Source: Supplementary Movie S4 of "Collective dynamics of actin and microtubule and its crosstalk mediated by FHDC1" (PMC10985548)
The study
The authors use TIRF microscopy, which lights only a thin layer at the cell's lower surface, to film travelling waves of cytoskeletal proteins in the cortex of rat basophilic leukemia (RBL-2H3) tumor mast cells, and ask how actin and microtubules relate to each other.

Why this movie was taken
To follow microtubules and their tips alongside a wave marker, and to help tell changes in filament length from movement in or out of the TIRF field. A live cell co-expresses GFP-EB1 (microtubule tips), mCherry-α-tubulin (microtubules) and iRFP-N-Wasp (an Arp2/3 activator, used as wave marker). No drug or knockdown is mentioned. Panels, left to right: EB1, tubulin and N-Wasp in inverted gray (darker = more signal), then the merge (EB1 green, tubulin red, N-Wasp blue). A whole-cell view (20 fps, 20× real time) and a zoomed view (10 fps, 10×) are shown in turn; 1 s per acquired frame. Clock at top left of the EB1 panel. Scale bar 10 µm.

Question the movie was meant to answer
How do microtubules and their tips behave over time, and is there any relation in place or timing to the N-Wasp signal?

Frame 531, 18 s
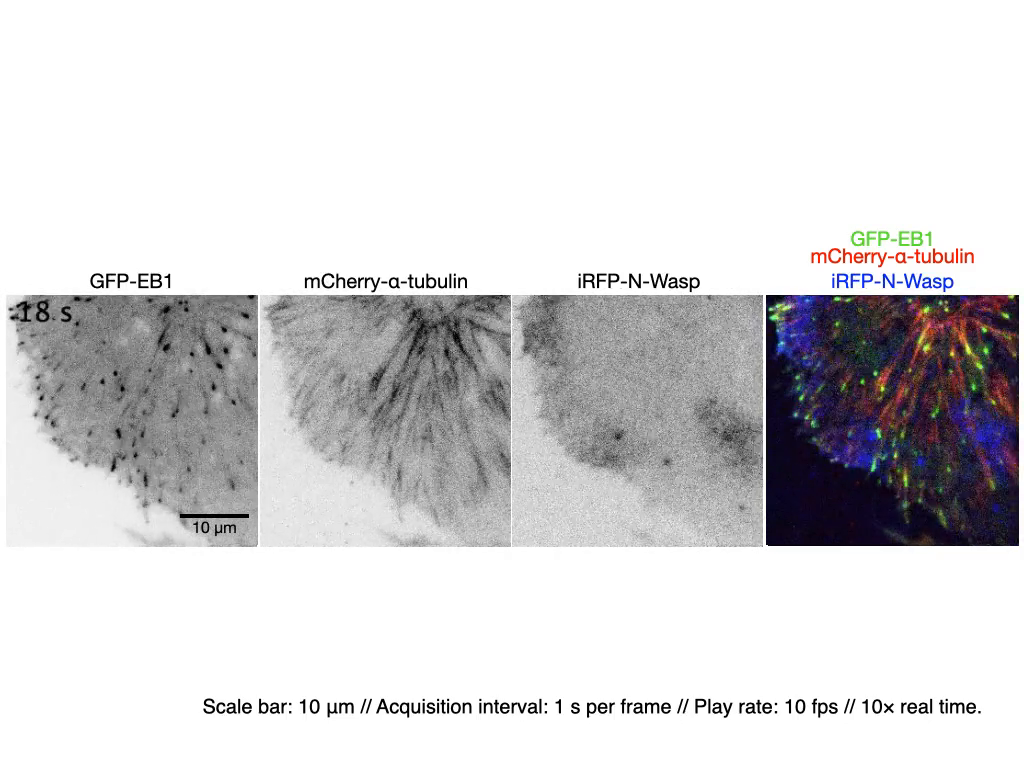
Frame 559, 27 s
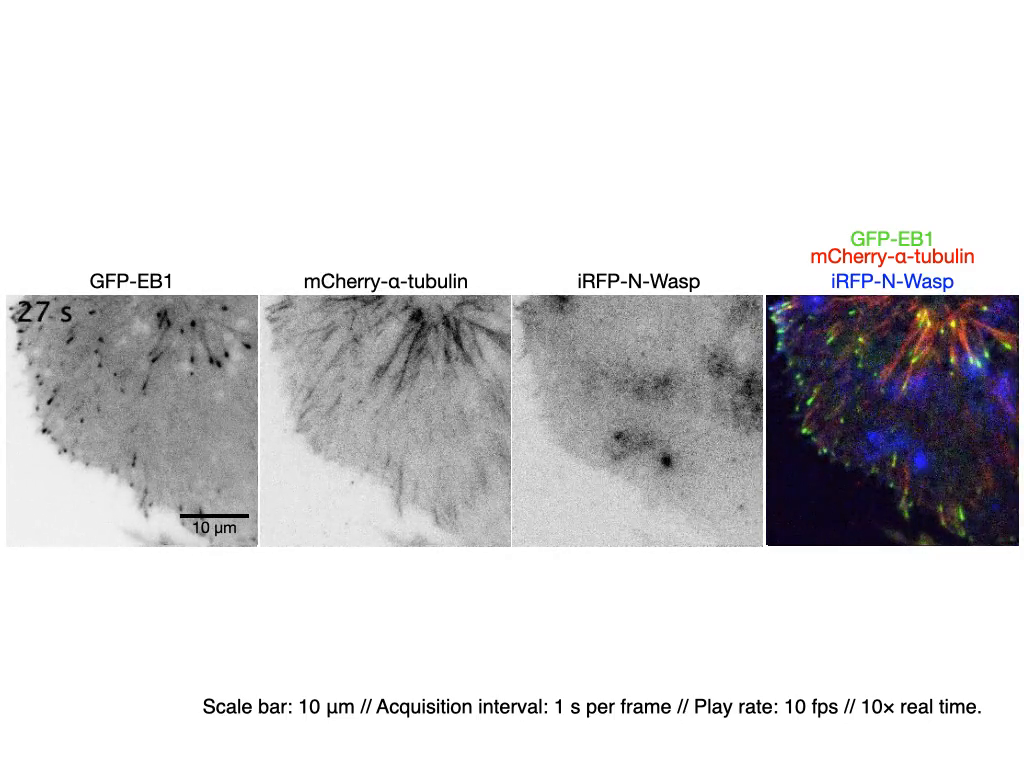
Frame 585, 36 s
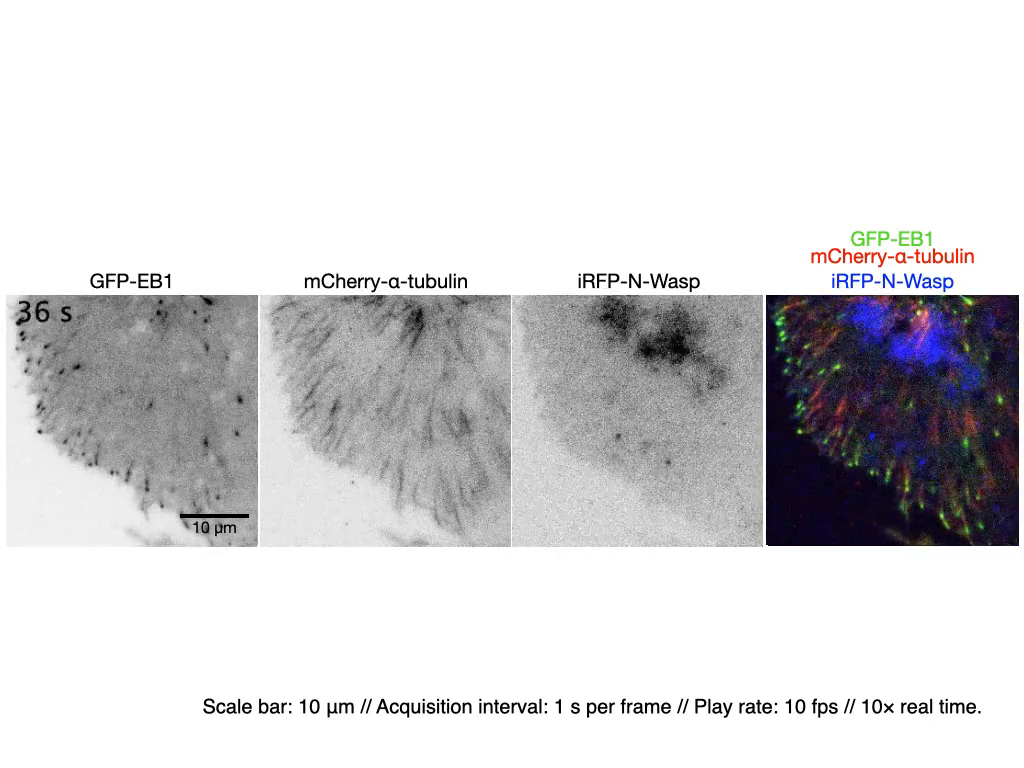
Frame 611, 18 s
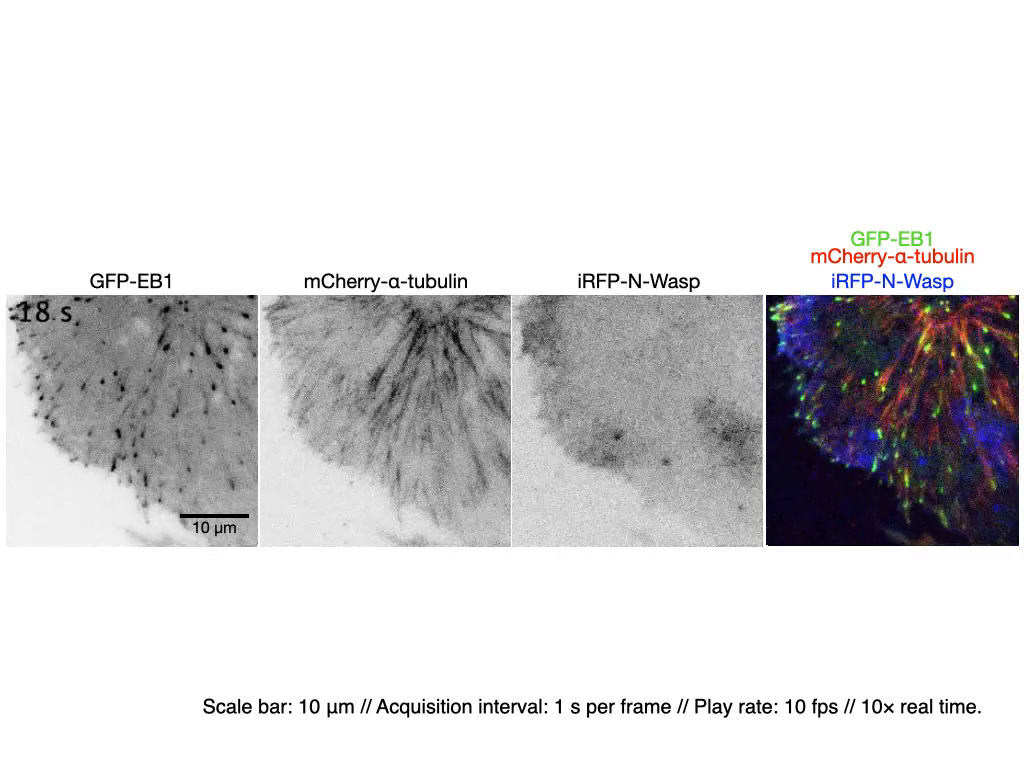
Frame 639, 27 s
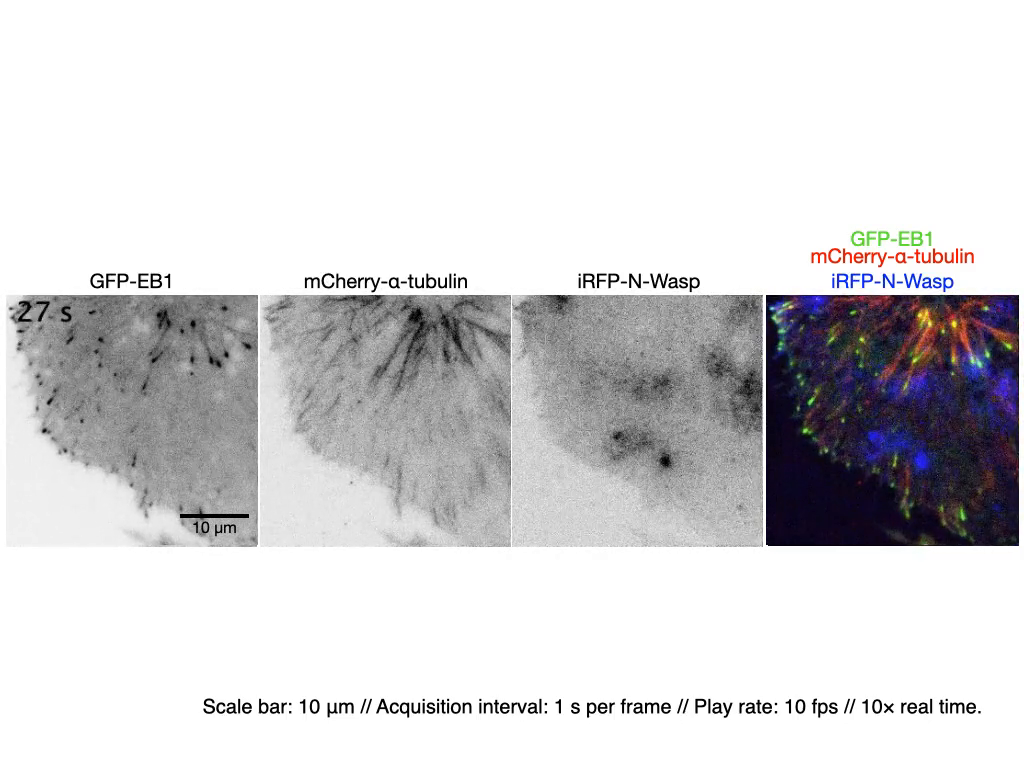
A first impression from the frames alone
Microtubules return outside-first as segments with bare inner ends, separated from the aster by a dark zone. Seen: streaks reappear across roughly 10 µm of outer cortex within about 5 s while the inner arms are still fading. They sharpen in place, many lack comets at their inner ends, and their inner ends do not clearly advance toward the aster. Faint streaks cross part of the gap by 44 s. Established: growth at the measured comet speed could rebuild only a few µm in this time. Inference: existing lattice settles back to the membrane and tip growth adds to it. Severed or non-centrosomal segments remain possible and would be interesting themselves.

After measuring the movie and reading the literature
Microtubule return follows the wave's own order
In 2 of 2 cells tested, microtubules fade as a wave of N-Wasp passes and become visible again about 13-16 seconds later in the order the wave passed, so the outside-first return seen here mostly reflects a wave that moved inward; whether the same filaments return is not settled.

What cannot be decided comes first: this movie has no depth information and no marked lattice, so it cannot tell microtubules that leave the illuminated layer from ones that shrink locally and regrow.

Waves of N-Wasp cross the lower surface of these mast cells, and microtubules fade as each arrives. The first reader saw microtubules return first in the outer cortex, as segments separated from the aster by a dark zone.

The sight is real in this one episode. Between about 30 and 44 s outer streaks return while inner arms fade; the outer 14-24 µm half-recovers almost together at 38-39 s in the central sector, while cortex near the aster is still at its minimum. The inner and outer thirds of 23 returning streaks brighten together. Bare inner ends are only partly borne out: 43% have a bright EB1 spot nearby. The edge of recovery does advance inward.

The order is not special to microtubules. In the whole-cell view visible tubulin half-disappears at the N-Wasp peak and half-returns about 16 s later, near the aster and far from it. Recovery is outside-first in 81% of 583 inward-wave patches but 13% of 414 outward-wave patches (patches overlap). A second cell, in Movie S3, repeats this, 90% and 24%: 2 of 2 cells. The dark zone is the wave's trailing trough, so severing need not be invoked, though it is not excluded.

What returns is less clear, and was tested in one cell. For persistent lattice: under outward waves the inner third fades first in 73% of 71 streaks and returns first in 81% of 48; the pre-wave pattern dims to 37% and returns to 67%; recovery outpaces comets of 0.22 µm/s. The same laboratory showed that the membrane undulates with these waves.

Against it: 21 of 23 comets are lost within 6 s; EB1 haze dips only 6%; newborn comets show no lattice behind them beyond about 1 µm; the pre-post pattern match (0.54) is no better than ordinary decay at that lag (0.52); single-streak slopes follow the wave only weakly, and recovery under inward waves has no direction. Local shrinkage and rescue, or a mixture, remain possible.

The source paper shows this episode in Fig. 7H and plots the anti-phase cycle. It reads the loss as depolymerisation rather than leaving the TIRF field, and in the passages read does not analyse the return. The headline order is ordinary wave-following. What remains is a modest doubt that depolymerisation explains all the fading.

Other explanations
A. Plus-end depolymerisation, then regrowth from the aster (the paper's reading for the loss). For: comets vanish (21 of 23); Fig. 7I-J shows loss from the outer side, in waves arriving at outer ends. Against as sole cause: inner third lost first in 73% of 71 streaks under outward waves; recovery faster than comets. Regrowth from the aster as sole cause about 10%; real shrinkage contributing, about 65%.
B. Local shrinkage and rescue of many short microtubules with scattered ends. Explains wave order, lost comets and lack of lattice behind newborn comets; bundled streaks could mimic inner-first fading. Not excluded; about 30% as main cause.
C. Severed or non-centrosomal segments. Not needed for the gap; no minus-end marker; not excluded. About 5-10%.
D. Focus drift, bleaching, codec. Unlikely as main cause: troughs are local, recover, follow waves in opposite directions, repeat in a second cell. Static pattern exists but is weak (background s.d. 1.7 against 6.6).
E. Channel bleed-through. Unlikely: signs are opposite and the tubulin minimum lags N-Wasp by about 6.5 s.

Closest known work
Nearest, PMC10985548 (opened): same movie; wave-locked tubulin loss and anti-phase return already shown and plotted. Left as new: the recovery order follows wave direction (2 of 2 cells) and, in one cell, inner-first fading of single streaks under outward waves.
PMC5762918 (opened, passages): same lab and wave type; membrane height undulates with and lags the F-BAR wave. No microtubule result in the passages returned.
PMC11378572 (opened with a microtubule/tubulin search): RBL actin waves; matches only in references.
PMC4805541 (abstract only): actin waves in neurites permit more microtubule polymerisation; different geometry and sign.
PMC3423385 (abstract only): microtubule displacements in TIRF in adipocytes; no waves in the abstract.

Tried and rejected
Fixed outside-first programme: rejected, order reverses with wave direction. Regrowth from the aster alone: recovery too fast. Lattice behind newborn comets: came out against pre-existing lattice beyond about 1 µm (30 births, noisy). Uniform membrane lift: EB1 haze dips only 6%. Same-track test: strong against rotated null but not against ordinary time decay (0.57 at 18-24 s, 0.52 at 24-32 s, 0.44 at 45-60 s); no wave-free control region was available, since waves recur everywhere. Following the gap past 44 s: alignment between zoom and whole-cell view was only approximate and timings near the aster disagreed by several seconds; the innermost zone stayed dim to about 66 s with a second N-Wasp peak near 49 s. Not run: single-streak test in Movie S3.

